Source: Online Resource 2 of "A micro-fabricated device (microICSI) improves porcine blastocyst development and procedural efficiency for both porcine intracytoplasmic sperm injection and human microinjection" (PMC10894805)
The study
The authors inject sperm into in vitro-matured pig oocytes by conventional ICSI (C-ICSI: a holding pipette grips the oocyte by suction) or in microICSI (the oocyte sits in a hemisphere inside a microwell, with a slot for the injection pipette and no holding pipette). They compare handling and embryo development.

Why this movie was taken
It is the authors' chosen "ideal example" of polar body orientation and injection of one oocyte per method. Top row, conventional ICSI; bottom row, microICSI. Centre panels: transmitted-light microscope view, no fluorescent markers, 10x objective with 2x magnifier; the injection pipette comes from the left (9 o'clock). Side panels: matching camera footage of the operator's hands on the controllers. White or yellow numbers count hand adjustments (a hand leaving one controller and using another); each row has its own timer (min:s), starting at zero. Scale bars 100 µm.

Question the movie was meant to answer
What steps, hand adjustments and time does each method take to orient and inject one oocyte, and how do they compare?

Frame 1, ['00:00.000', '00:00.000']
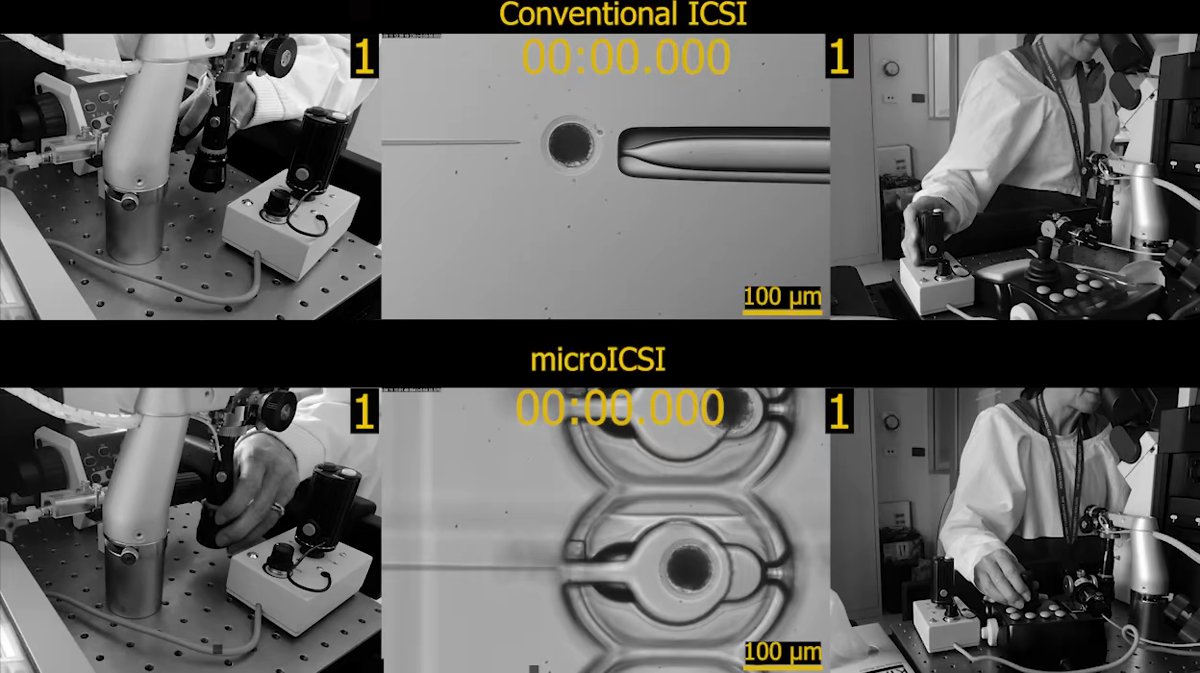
Each row shows one in vitro-matured pig oocyte about to receive a sperm. The cell's cytoplasm is nearly opaque because pig oocytes store abundant lipid, and the paler rim around it is the zona pellucida, the glycoprotein coat that sperm normally have to bind and cross. A mature oocyte waits at metaphase II, with its spindle usually under the membrane near the first polar body. The spindle cannot be seen here, so operators use the polar body as its landmark and usually set it at 6 or 12 o'clock to the needle (general ICSI practice, PMC12401136). Injection bypasses zona penetration and membrane fusion. In mammals generally, a sperm factor (PLCζ) then triggers calcium oscillations that release the meiotic arrest, though pig oocytes often activate poorly after ICSI.

The experiment asks how the oocyte can be oriented and held against the needle's push. At time zero, the conventional oocyte lies free between the injection pipette and the holding pipette, touching neither. The microICSI oocyte sits in its hemisphere with room to move, the injection pipette lined up at the slot and another oocyte in the adjacent well. Both zonae look unpierced. The small body on the conventional oocyte lies outside its zona, so it is probably cumulus debris; I cannot identify either polar body, which would lie inside. The printed bar makes the ooplasm only about 53 µm wide, half the roughly 110 µm in another movie of this paper, so I give distances in oocyte diameters (zona included). Both counters read 1.

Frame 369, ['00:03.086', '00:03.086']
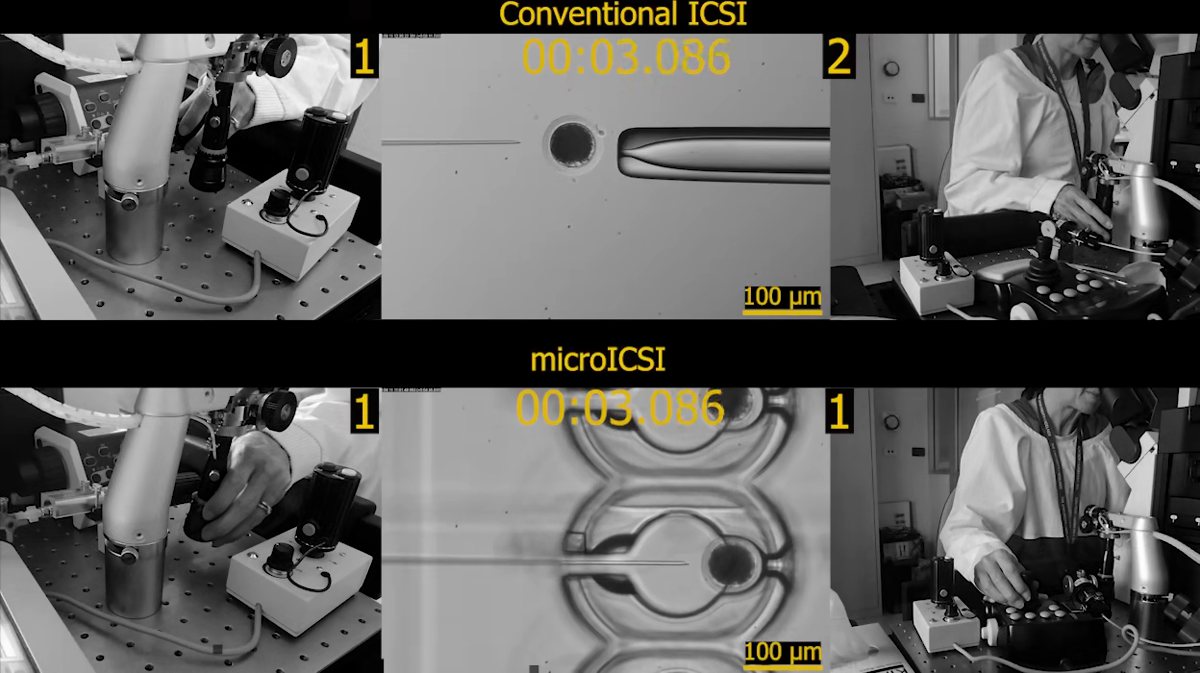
The microICSI oocyte is being seated against a wall that can resist the needle. The injection pipette enters through the slot and, between about 0.9 and 2.1 s, pushes the oocyte in steps by about three-quarters of its diameter into the pocket at the far side of the well, its tip staying at the near edge of the zona; fluid flow may help. The cell moves as a whole because a free oocyte yields to force more easily than its elastic zona can be pierced. It slides with almost no turn in the image plane during the main push: a speck at its zona keeps nearly the same bearing. At the end the pipette backs off slightly. The cell still looks round, so I see no sign of penetration or sperm delivery, and the polar body is still not identifiable.

The conventional oocyte has not visibly moved or been gripped by suction. The operator has spent these seconds changing controllers, bringing one counter to 2, while both microICSI counters remain at 1.

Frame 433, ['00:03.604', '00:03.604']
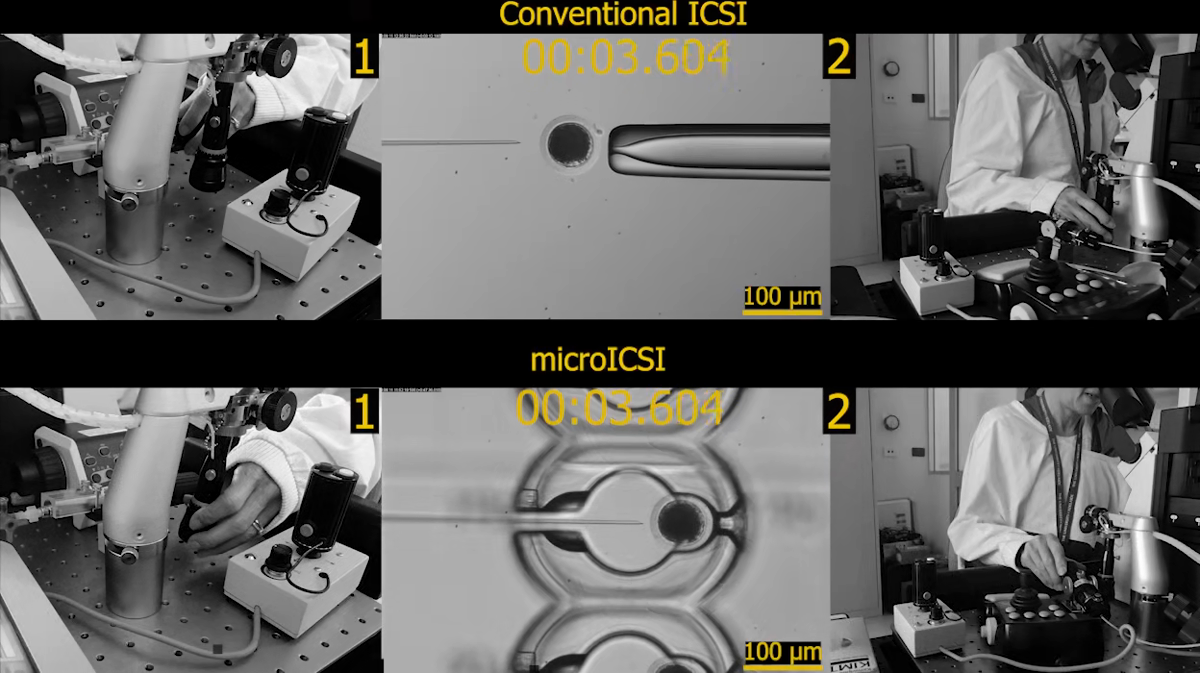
The conventional oocyte is still unrestrained, but the holding pipette has begun to close on it. In the second half of this interval the pipette advances by about a sixth of the oocyte's diameter, and the oocyte drifts slightly the same way, toward the needle. It moves without contact, so medium displaced by the advancing pipette is probably nudging it. Suction has evidently not captured it yet, since capture would pull it the other way, against the pipette mouth. Its zona stays round.

The microICSI oocyte shows no real displacement: the picture dissolves between two shots, so the apparent jump of cell and wells is an edit. Afterwards an oocyte, presumably the same one, sits in the same pocket against the far wall, still round and in sharper focus, with the tip clearly short of its zona. That is consistent with the well keeping it seated, although the cut hides what happened between shots, including any reorientation. Its right-hand counter now reads 2. I see no penetration in either oocyte, and neither polar body is clear.

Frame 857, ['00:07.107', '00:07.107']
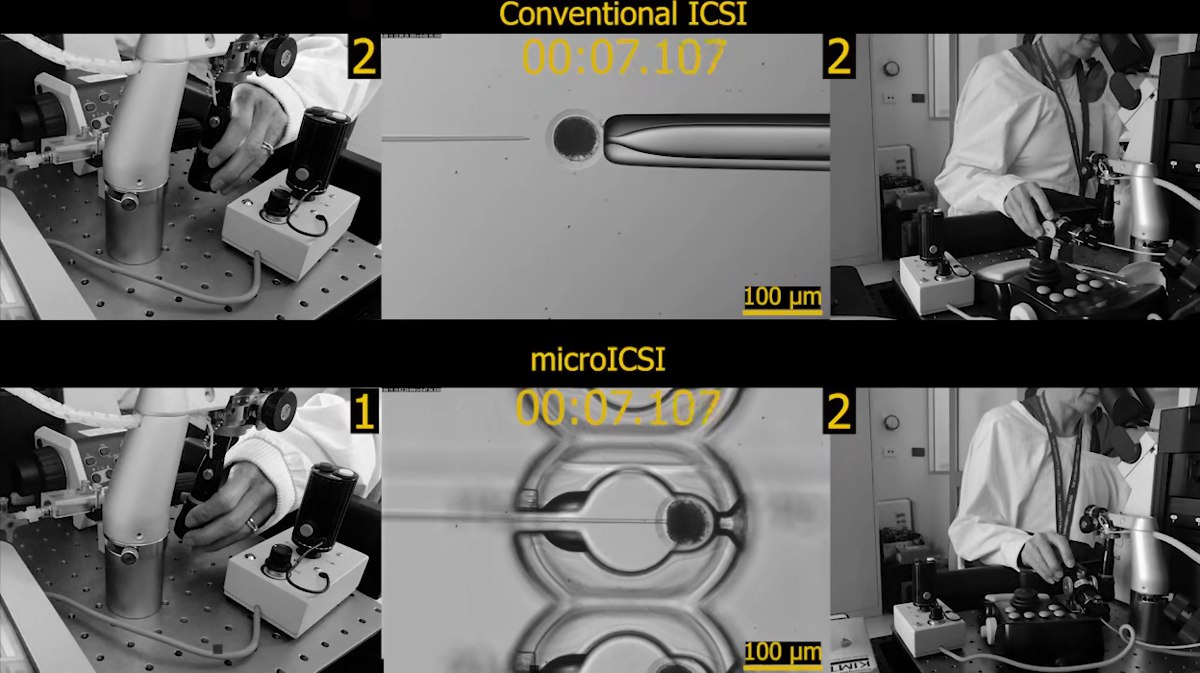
The needle now breaks into the microICSI oocyte while the far wall holds the cell. It reaches the zona at about 4.5 s and drives the near side flat, shortening the ooplasm along the push by about 15% by 5.0–5.1 s. The oocyte cannot slide away, so the force goes into its elastic coat and cortex. Within about 0.2 s the cell then springs back most of the way along the needle, whose shaft now crosses the zona and disappears at the dark ooplasm. Such sudden recoil is what puncture of the zona would give. The oolemma could still be stretched over the tip at that moment, but just before the interval ends granules appear inside the needle next to the cell, probably the first ooplasm drawn in. The near side stays flattened, and no ooplasm leaks out.

The conventional oocyte has probably been captured by suction. The holding pipette comes up level with it; then, at about 4.5–5.0 s, the oocyte moves about a seventh of its diameter toward the mouth, reversing its earlier drift, and stays there. Negative pressure would pull it this way until the zona sealed the opening. The zona remains round, so the hold is probably gentle. Later the operator changes controllers, bringing the counters to 2 and 2, and the needle advances slightly, still short of the cell. The microICSI counters stay at 1 and 2, and neither polar body is identifiable.

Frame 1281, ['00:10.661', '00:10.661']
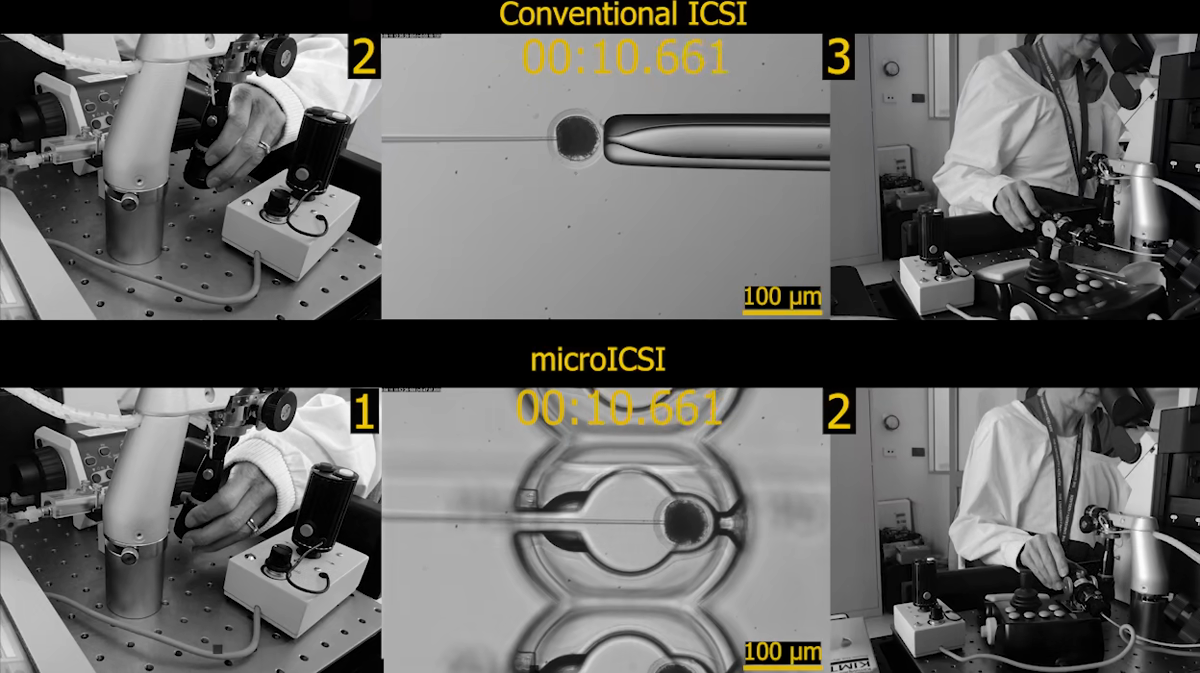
The conventional oocyte is now penetrated while suction holds it. The right-hand counter goes to 3, then the needle meets the zona at about 8.1 s. Pinned at the holding pipette, the cell cannot retreat, so its near side is driven flat and the ooplasm shortens by about 20% by 8.6 s. It then recoils within about 0.1 s, and the needle's shaft is left crossing the zona into the opaque ooplasm. This is the same load-and-release seen in the microICSI oocyte, so wall and suction do the same mechanical job. Recoil marks puncture of the zona; whether the oolemma has also torn is hidden. The near side stays somewhat flat.

The microICSI oocyte has its ooplasm drawn into the needle and returned. A granular column lengthens back from the cell until about 9 s, reaching a little more than one ooplasm width outside it, then travels forward and has nearly all re-entered by about 10.2 s. With a spiked pipette, aspirating cytoplasm before releasing the sperm is the usual step (PMC12401136), and free flow of ooplasm is taken as confirmation that the oolemma has broken (PMC7653966). So this oocyte's membrane was very probably open by now, and the return stroke is the likely moment of sperm delivery, although no sperm can be recognised. The counters remain at 1 and 2, and neither polar body is identifiable.

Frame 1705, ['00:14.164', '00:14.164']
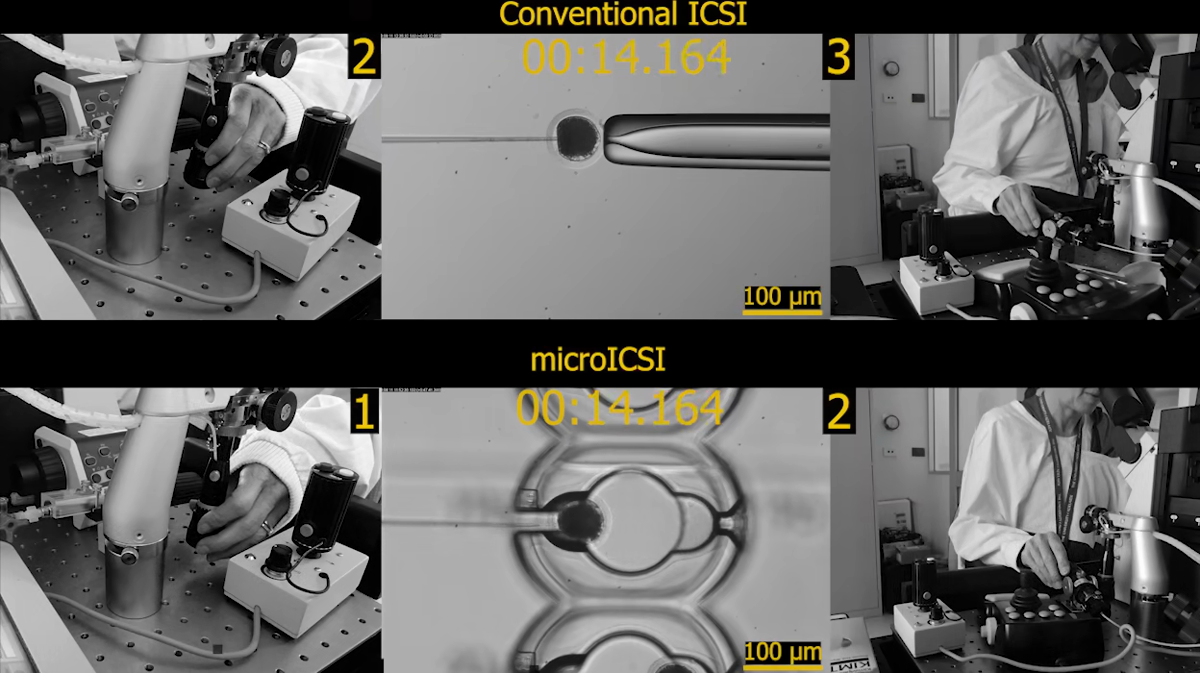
The microICSI oocyte is dragged off its wall by the needle lodged in it, then stripped from it at the slot. Needle and cell move back together by nearly twice the oocyte's diameter in about 1.4 s, with little visible slip at first. Meanwhile a dark column inside the needle advances toward the cell by more than an oocyte diameter relative to the glass, so fluid is flowing out, not in, and suction is unlikely to be the grip; friction of the zona and membrane around the shaft explains it better. The slot is too narrow to admit the oocyte, so it stops there while the needle keeps sliding back, and by about 14.1 s the tip is visible outside the zona. The slot thus does what holding suction does in the other method: it keeps the cell while the needle leaves. The ooplasm stays dark and compact, without visible leakage.

The conventional oocyte, still held, now has its own ooplasm aspirated. From about 12.4 s dark granular material streams back inside the needle, farthest at about 13.6 s, more than two ooplasm widths outside the cell and roughly twice as far as in the microICSI oocyte; it is already starting forward again as the interval ends. The oolemma has therefore very probably broken. The cell barely changes outline, and no hand adjustments are added, leaving the counters at 2 and 3 versus 1 and 2.

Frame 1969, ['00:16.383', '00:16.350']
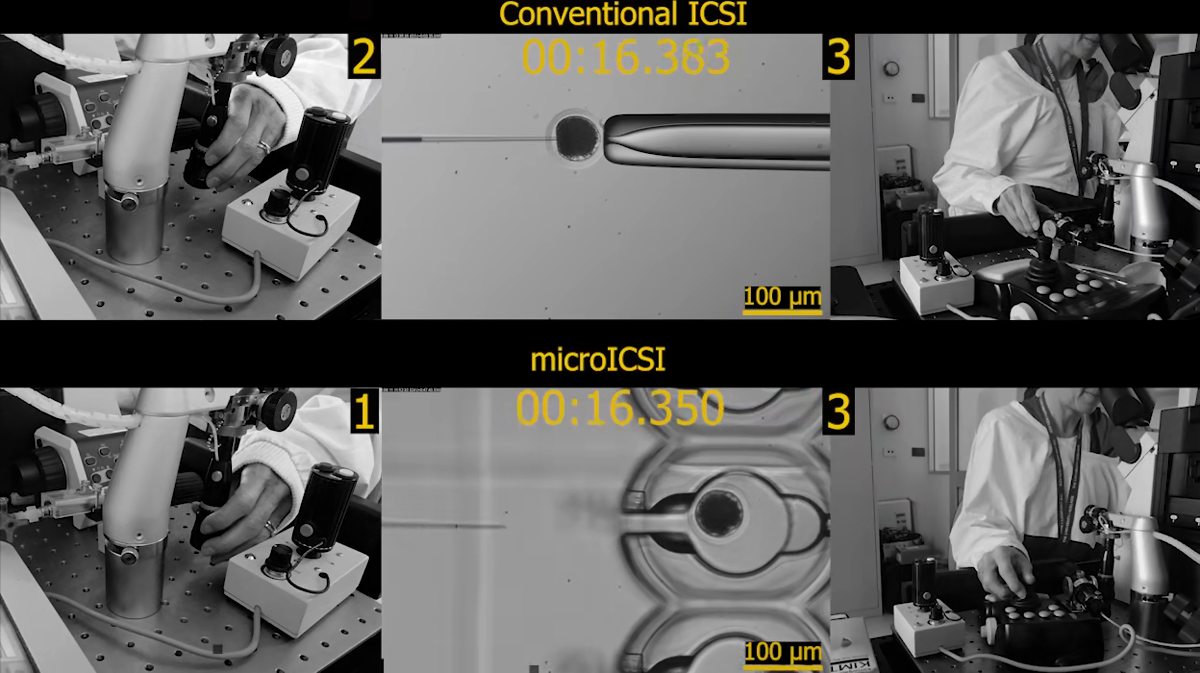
The microICSI oocyte, already free of the needle, is pushed back into its well. From about 14.5 s the tip returns to the zona and, in under half a second, moves the oocyte about 0.7 of its diameter away from the slot. The dark column inside the needle advances with the tip at a constant spacing, so a mechanical push explains the move and no outflow is needed. The needle then withdraws, and the counter reaches 3 as the operator moves the stage, carrying oocyte and well together away from the tip. The oocyte keeps its place without a pipette, and its ooplasm stays dark and round within the zona, so I see no gross lysis after penetration.

The conventional oocyte receives its ooplasm back: the granular column travels forward and disappears into the cell by about 15 s. Over the last 0.4 s a dark column advances along the needle toward the cell by about half an oocyte diameter while the needle still reaches into the ooplasm. It is probably an internal fluid boundary, so fluid is being expelled, very likely into the cell, and this is the likely period of sperm delivery. The outline of the ooplasm hardly changes, so the volume is probably small for the cell. The counters stay at 2 and 3. No sperm can be recognised, and neither polar body is clear.

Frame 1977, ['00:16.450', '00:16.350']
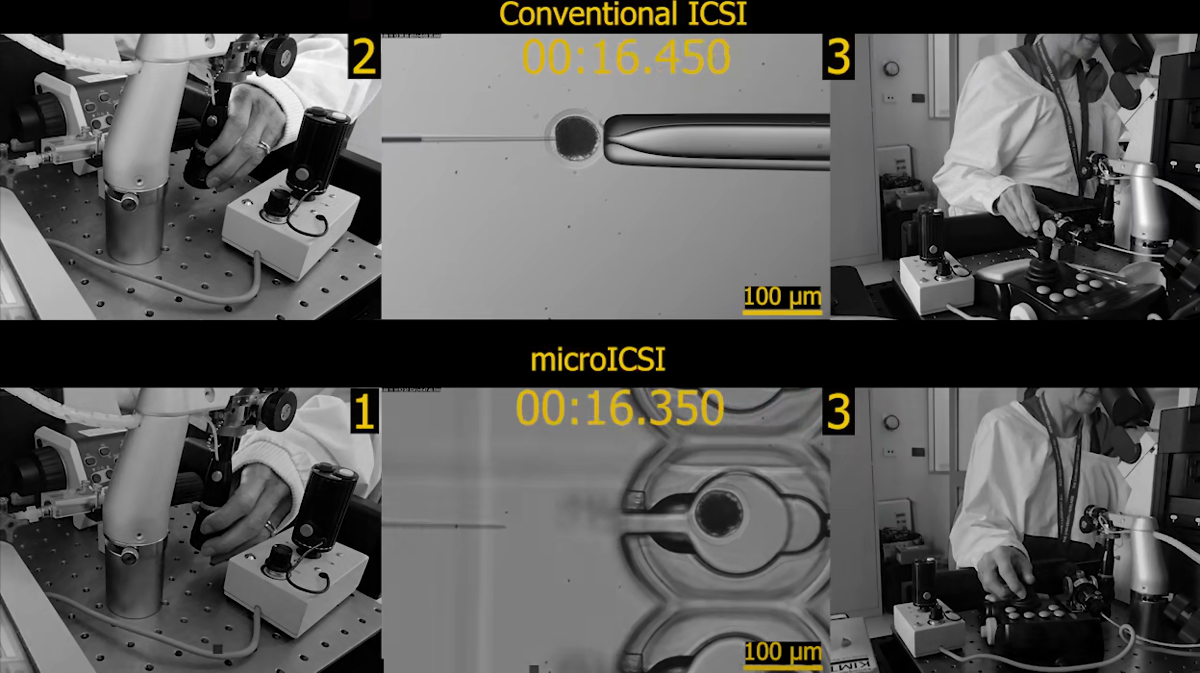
Neither oocyte visibly changes, which is expected because only 67 ms of conventional footage has passed. The microICSI timer has stopped at 16.350 s while the conventional one runs on, so the authors evidently count the microICSI procedure as finished, with its counters at 1 and 3. That fits the sequence seen: penetration, aspiration and return of ooplasm, then stripping from the needle at the slot. The release of the sperm itself was never visible. If the microICSI picture has frozen along with its timer, the oocyte's stillness from here says nothing about how well it tolerated the needle. Its last view shows a round, dark ooplasm inside the zona, with no gross lysis.

The conventional oocyte is still held at the pipette mouth with the needle in it and the counters at 2 and 3. The dark fluid column in the needle has almost stopped, so expulsion is ending, but the needle has still to be removed and the cell released.

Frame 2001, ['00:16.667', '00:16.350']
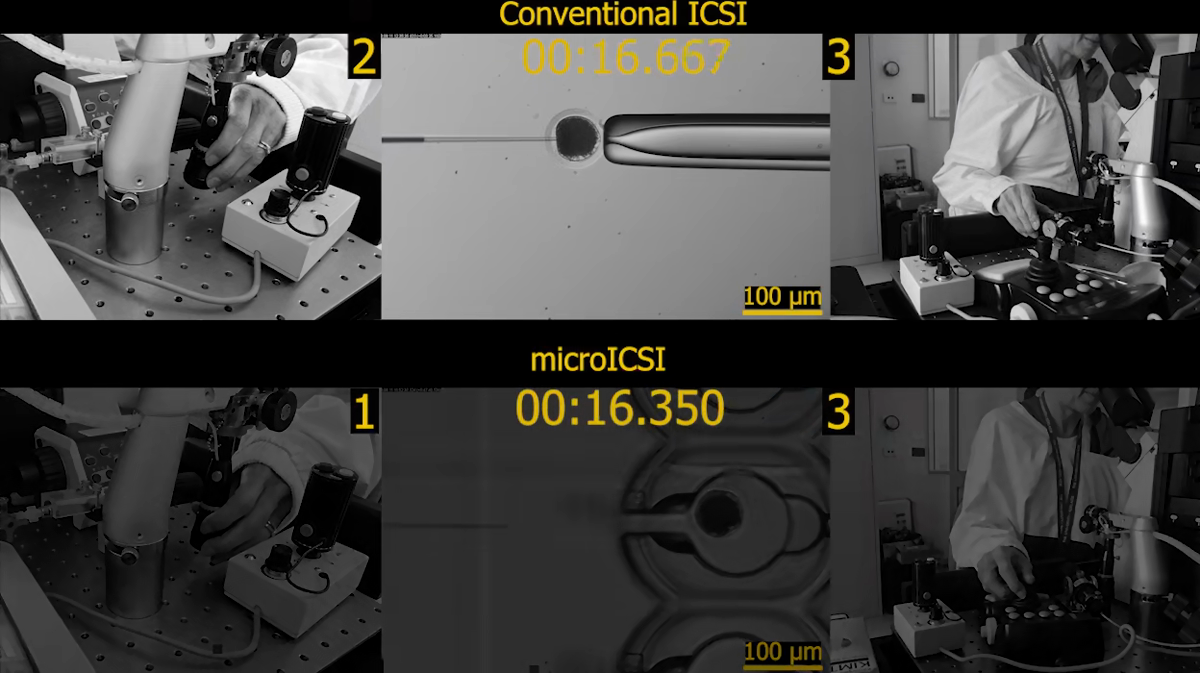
The conventional oocyte does not visibly change over these 0.2 s. It stays at the holding pipette's mouth, zona round, with the needle passing through the zona into its opaque ooplasm. Inside the needle, the dark column creeps only very slightly farther toward the cell, so the expulsion of fluid that began about half a second earlier has nearly stopped. Any fluid delivered has gone into a cell whose membrane was very probably already opened by aspiration, yet the ooplasm neither swells measurably nor leaks, so the added volume is probably small. I cannot see a sperm. The counters stay at 2 and 3.

The microICSI oocyte gives no new physiological information: its row is being faded out with the timer stopped at 16.350 s, so the darkening is an edit, not a change in the cell. The fade supports my reading that the authors count this procedure as complete, with counters at 1 and 3, while the conventional one continues.

